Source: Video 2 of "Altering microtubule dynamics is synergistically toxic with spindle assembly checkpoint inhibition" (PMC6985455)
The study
The authors screen small molecules on human cells that are aneuploid or that mis-segregate their chromosomes, and follow up SKI606 (bosutinib), an inhibitor of Src kinase, asking how it acts on dividing cells.

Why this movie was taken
It is one of a set of eight, in which four human cell lines expressing EB3-GFP are filmed without and with SKI606. This one shows RPE1 cells (near-diploid, non-cancer, from retinal epithelium) treated with SKI606 (0.5 µM in the matching figure); Video 1 is the untreated counterpart. EB3-GFP (shown in grey) labels the plus-end tips of microtubules, so moving spots can be tracked to measure growth. The matching figure reports measurements made in mitosis. Single panel, live imaging, 16 frames of 220 by 233 pixels. Each frame is a maximum projection of a z-stack; the authors measured on individual z-planes. Frame interval and scale are not stated, and no clock or scale bar is visible in the first and last frames.

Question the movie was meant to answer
How do the EB3-labelled microtubule plus ends move in an RPE1 cell treated with SKI606, and how fast, for comparison with untreated cells?

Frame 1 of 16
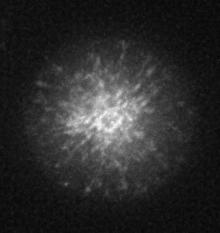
This is a single RPE1 cell, apparently in mitosis, whose microtubules grow outward from one central focus. Each microtubule adds GTP-tubulin at its plus end, and EB3 binds the newly added stretch before its GTP is fully hydrolysed. EB3-GFP therefore forms a short comet on growing ends and leaves shrinking or paused ones, while unbound protein gives a cytosolic haze. Comet displacement over time reports growth rate, which matters because, in other work, abnormally fast mitotic growth has been linked to lagging chromosomes and chromosome mis-segregation (PMC7808936). The experiment asks whether inhibiting Src with SKI606 changes that rate, so Video 1 is the necessary reference.

The haze fills a roundish cell, as expected of mitotic rounding. Many microtubules are growing: streaks lie mostly along radii around the dense focus, and sparser comets reach the periphery. The bright ring at the focus, about a tenth of the cell's diameter and with a dimmer interior, is probably young plus ends crowded around the centrosomes. No second pole is visible, so the spindle is probably monopolar. The untreated cell in Video 1 also has a single aster, and other work with this kind of EB3 assay blocks Eg5 to hold cells in prometaphase with monopolar spindles (PMC7723298); I don't know that it was done here. A bipolar spindle seen end-on is less likely. Microtubule assembly clearly persists in the drug, but one frame gives no speed.

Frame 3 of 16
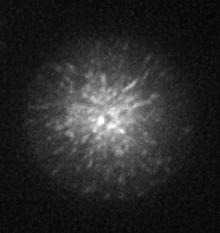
Plus ends keep growing outward from a stationary centre, the expected result when minus ends stay near the pole and tubulin adds at the far ends. Among the radial streaks, a bright one and its neighbour each lie farther from the focus than in the preceding frame, by about 4% of the cell's diameter, probably the same comets advancing. Most others can't be matched with confidence: comets are crowded, and in this projection growth toward or away from the viewer would look slow. With no frame interval, this gives direction and a step per frame but not a rate, so nothing yet says whether SKI606 slows growth.

At the centre, EB3 is now concentrated in a few bright spots around the same dim core, replacing the more even ring. The brightest spot has kept its place since the frame before, so it isn't one comet moving sideways. It may be a site of repeated nucleation beside a centrosome, or ends growing along the viewing axis. Two centrosomes that never separated would be expected in a monopolar spindle, but the spots alone don't count them.

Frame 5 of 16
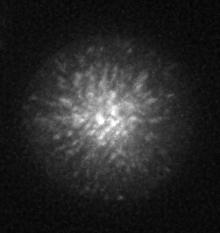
The central EB3 pattern now looks less like chance crowding. The brightest spot still holds its place, and EB3 has built up on the opposite side of the dim core and stayed there for two frames, while the spots below keep rearranging. Fixed positions amid moving comets suggest sites where new ends keep emerging, probably pericentriolar material. Two unseparated centrosomes fit somewhat better than before, but one centrosome's ring or ends growing along the viewing axis remain possible.

Around them, the aster keeps its form while its growing ends turn over. The bright outward streak gives way to a broader, dimmer group slightly farther out; the original comet may be among them, or may have lost EB3 at catastrophe. Just inside the cell margin, one EB3 spot has kept its place in every frame since the first, while comets elsewhere move several times their own width. Since paused ends normally lose EB3, this is more likely growth along the rounded cortex in depth, successive arrivals at one place, or EB3 held there. Speed and any drug effect stay unresolved.

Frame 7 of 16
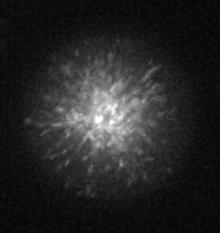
Microtubules keep polymerising from the aster toward the cortex, and one group now gives a convincing trajectory. The EB3 streak that had broadened lies farther out along the same radius, narrow again, so its earlier dimming was probably not catastrophe of the whole group. Its path since frame 2 is nearly straight, with an average advance of about 4% of the cell's diameter per frame. Separated radial comets now also fill the sector below and to one side of the focus. Near the cell edge, some isolated spots seen in the previous frame are gone, as expected if those ends stopped growing or shrank at the cortex, though growth out of the sampled planes could do the same. At least three others stay where they were, including the one present since frame 1, so EB3 lingers at some places on the margin.

At the centre, the brightest site persists, and two weaker sites across the dim core also hold their places, so they don't all rearrange as I suggested. Three fixed sites weaken the simple two-centrosome reading; they fit plus ends emerging around the rim of pericentriolar material, although two close centrosomes are still possible. SKI606's effect on growth rate remains unmeasured.

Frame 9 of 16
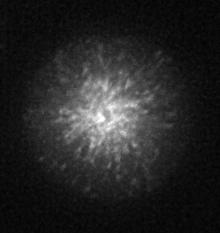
Growing plus ends keep reaching the cell periphery while others take their place nearer the focus, so the aster turns over without changing its overall form. The EB3 group followed earlier continues along its radius and is now a few faint spots near the cell margin. Its fading could mean that ends are pausing or shrinking near the cortex, or growing out of the sampled depth. On the opposite side, an outlying comet also shows plausible outward steps, while a marginal spot stays put for one frame and then vanishes. Many short radial streaks now surround the focus, consistent with continued nucleation, although regrowth of shrunken microtubules would look similar.

The brightest central site persists but is less compact. The lower of the two weaker sites has blurred into a diffuse band, so calling all three fixed was too strong. One stable site beside a dim core, with a changing rim opposite, fits renewed growth around pericentriolar material but does not settle the number of centrosomes.

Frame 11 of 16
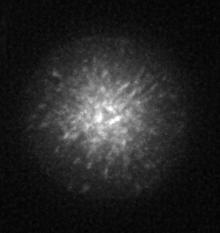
Plus ends keep growing outward from the stationary focus. A well-isolated comet, at most a faint spot at the last note, brightens in an outer sector of the cell and steps closer to the margin by about 3% of the cell's diameter. A comet near the opposite edge makes a smaller outward step. Across the aster, the typical outward displacement per frame is now shorter than in the first eight frames, roughly two-thirds of it. Growth may have slowed, or more of the visible ends may now be tilted out of the projected plane; uneven frame timing can't be excluded either.

One EB3 spot just inside the margin has barely moved since the first frame. Successive ends may be reaching the same place, or EB3 may be held there; a single end growing in depth at the speed of its neighbours would probably have run out of cell by now. Simple pausing is also unlikely, because EB3 should then dissociate.

At the focus, the lower site has become compact again, as a short streak, so three EB3 foci once more surround the dim core. Its loss and return suggest waves of new growth around pericentriolar material rather than a permanent structure. No separation into two poles is visible, and any SKI606 effect still needs Video 1.

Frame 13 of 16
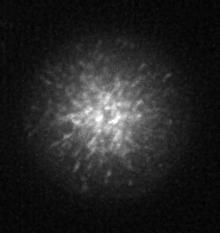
Plus ends continue to grow out from the focus, and two now give short tracks, one on each side of the cell. In each, an EB3 comet advances along its radius toward the margin. By the comets' centres the second step is only about half to two-thirds of the first, but in one of them the leading tip advances almost equally both times, because the comet changes length. So slowing near the cortex is possible but not shown; bending out of the projected plane or a mismatched comet could also shorten a step. Nearer the focus, longer radial streaks have appeared on the side away from these tracks, consistent with fresh nucleation or rescue replacing ends lost outside.

The marginal spot present since frame 1 still hasn't moved, though it has dimmed a little. Its persistence favours successive arrivals, or a cortical EB3 accumulation, over one microtubule growing along the cortex.

At the focus, EB3 briefly forms a nearly closed rim, then its upper part weakens, leaving the brightest site and the lower one facing each other across the dim core. A ring of pericentriolar material or two close centrosomes both fit, and the poles have not separated.

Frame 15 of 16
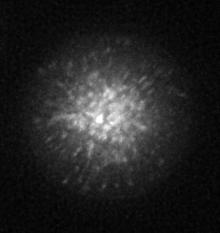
Plus ends are still elongating toward the cortex, and two microtubules on the same side of the cell now give the cleanest tracks so far. One comet's tip advances along its radius in two nearly equal steps, each about 4% of the cell's diameter, and ends close to the margin. Its neighbour also moves outward twice, with the second step somewhat shorter than the first. Together they leave slowing near the cortex undecided: the shorter steps could be real or could reflect tilt out of the projected plane or imperfect matching. Between these tracks, the marginal EB3 spot known since frame 1 stays in place. A single growing end could hardly remain there so long, so it more likely marks successive arrivals or EB3 held at the cortex. On another side, a band of EB3 lengthens outward from the aster, consistent with several ends growing together.

At the focus, the brightest site blurs and then becomes compact again, while the opposite site loosens into a dimmer, ring-like patch. This asymmetry could reflect two close centrosomes at different depths, but uneven growth around one centrosome remains possible. Growth persists in SKI606; its rate relative to untreated cells is still unknown.

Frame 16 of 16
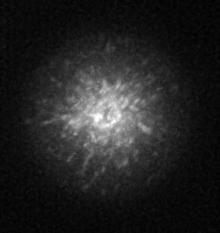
Microtubules on several sides of the aster elongate outward together, so plus-end growth persists in SKI606 through the last frame. The EB3 band noted last time reaches farther along its radius. A separate short comet between the focus and the margin makes a similar outward step, while a group on the opposite side advances less and broadens, perhaps because its ends are diverging or tilted in depth. Several marginal spots have faded or gone, as expected if those ends stopped growing or left the sampled planes. The one present since frame 1 is still there, which sets it apart from ordinary comets.

At the focus, EB3 joins the brightest site to the opposite patch through a curved rim around the dim core. The patch's separate, ring-like look was therefore short-lived, which weakens my suggestion of two centrosomes at different depths. A similar, more regular rim surrounds the focus of the untreated cell in Video 1, so it needn't be a drug effect. One pericentriolar region or two close centrosomes could share such a rim.

No second pole has separated in the movie. Its tracks show radial growth. Comets that can be followed take longer steps per frame than in Video 1, but reading that as faster growth requires the same frame interval and scale in both.

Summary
In this rounded, apparently mitotic RPE1 cell, microtubules grow from a central organising region toward the cortex. EB3 binds the newly added, GTP-rich stretch at each growing plus end and leaves when growth stops, so comets show where tubulin is being added. Times are frame numbers only.

In frame 1 a dense aster already surrounds a rim of EB3 with a dim core. One comet group can be followed outward from frame 2 until it fades near the margin around frames 9 to 10. Short tracks recur on several sides through frames 11 to 15, and a band of EB3 extends outward in frames 15 to 16. New streaks keep appearing near the focus, through nucleation or rescue, so the aster turns over while keeping its form. The EB3 rim breaks into foci by frame 3, changes repeatedly, and is largely continuous again in frame 16. No second pole separates. A monopolar spindle fits best: the untreated cell in Video 1 has the same single aster, so the drug needn't be its cause, and related EB3 assays block Eg5 to obtain it (PMC7723298).

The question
This movie answers the question partly. Plus ends move mainly outward along radii in the presence of SKI606, from frame 1 to frame 16. The clearest group advances about 7 pixels, or 4% of the cell's diameter, per frame on average; its last steps near the margin are shorter. The two cleanest late tracks disagree, one with equal steps and one with a shorter second step, so real slowing before the cortex is undecided.

Comets that can be followed over three frames take a median outward step of about 5.5 pixels (3% of cell diameter), against about 4 pixels (2%) in Video 1. Nothing here suggests that SKI606 slows growth. If frame interval and scale are the same in both, this cell's ends grow faster, mainly in the first half of the movie. That is one cell per condition, in projection and without a time base; calibrated tracks from many cells are needed.

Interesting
1. One EB3 site beside the dim core stays in place from frame 2 to frame 16, while the rest of the rim keeps changing. It may mark steady nucleation at a centrosome, or two unseparated centrosomes of unequal activity. I am confident of its persistence, not of its cause. Imaging centrin and pericentrin with EB3, plane by plane, would count centrosomes and place the rim.

2. One EB3 spot just inside the margin is present in all 16 frames at the same place in the cell. A single end growing at its neighbours' speed could hardly stay there so long, so successive ends may arrive at one cortical site, or EB3 may be held or aggregated there. Other marginal spots last only a few frames. Confidence is high for persistence, low for cause. Faster imaging with a microtubule and a cortical marker, plus photobleaching of the spot, would separate these.

3. The typical outward displacement per frame falls by about a third between the first and second halves of the movie, with no such change in Video 1. Growth may slow, fewer ends may lie in the projected plane, or frame timing may vary. Some late comets still step as far as early ones, so confidence in real slowing is low. Plane-by-plane tracking with recorded time stamps would decide.

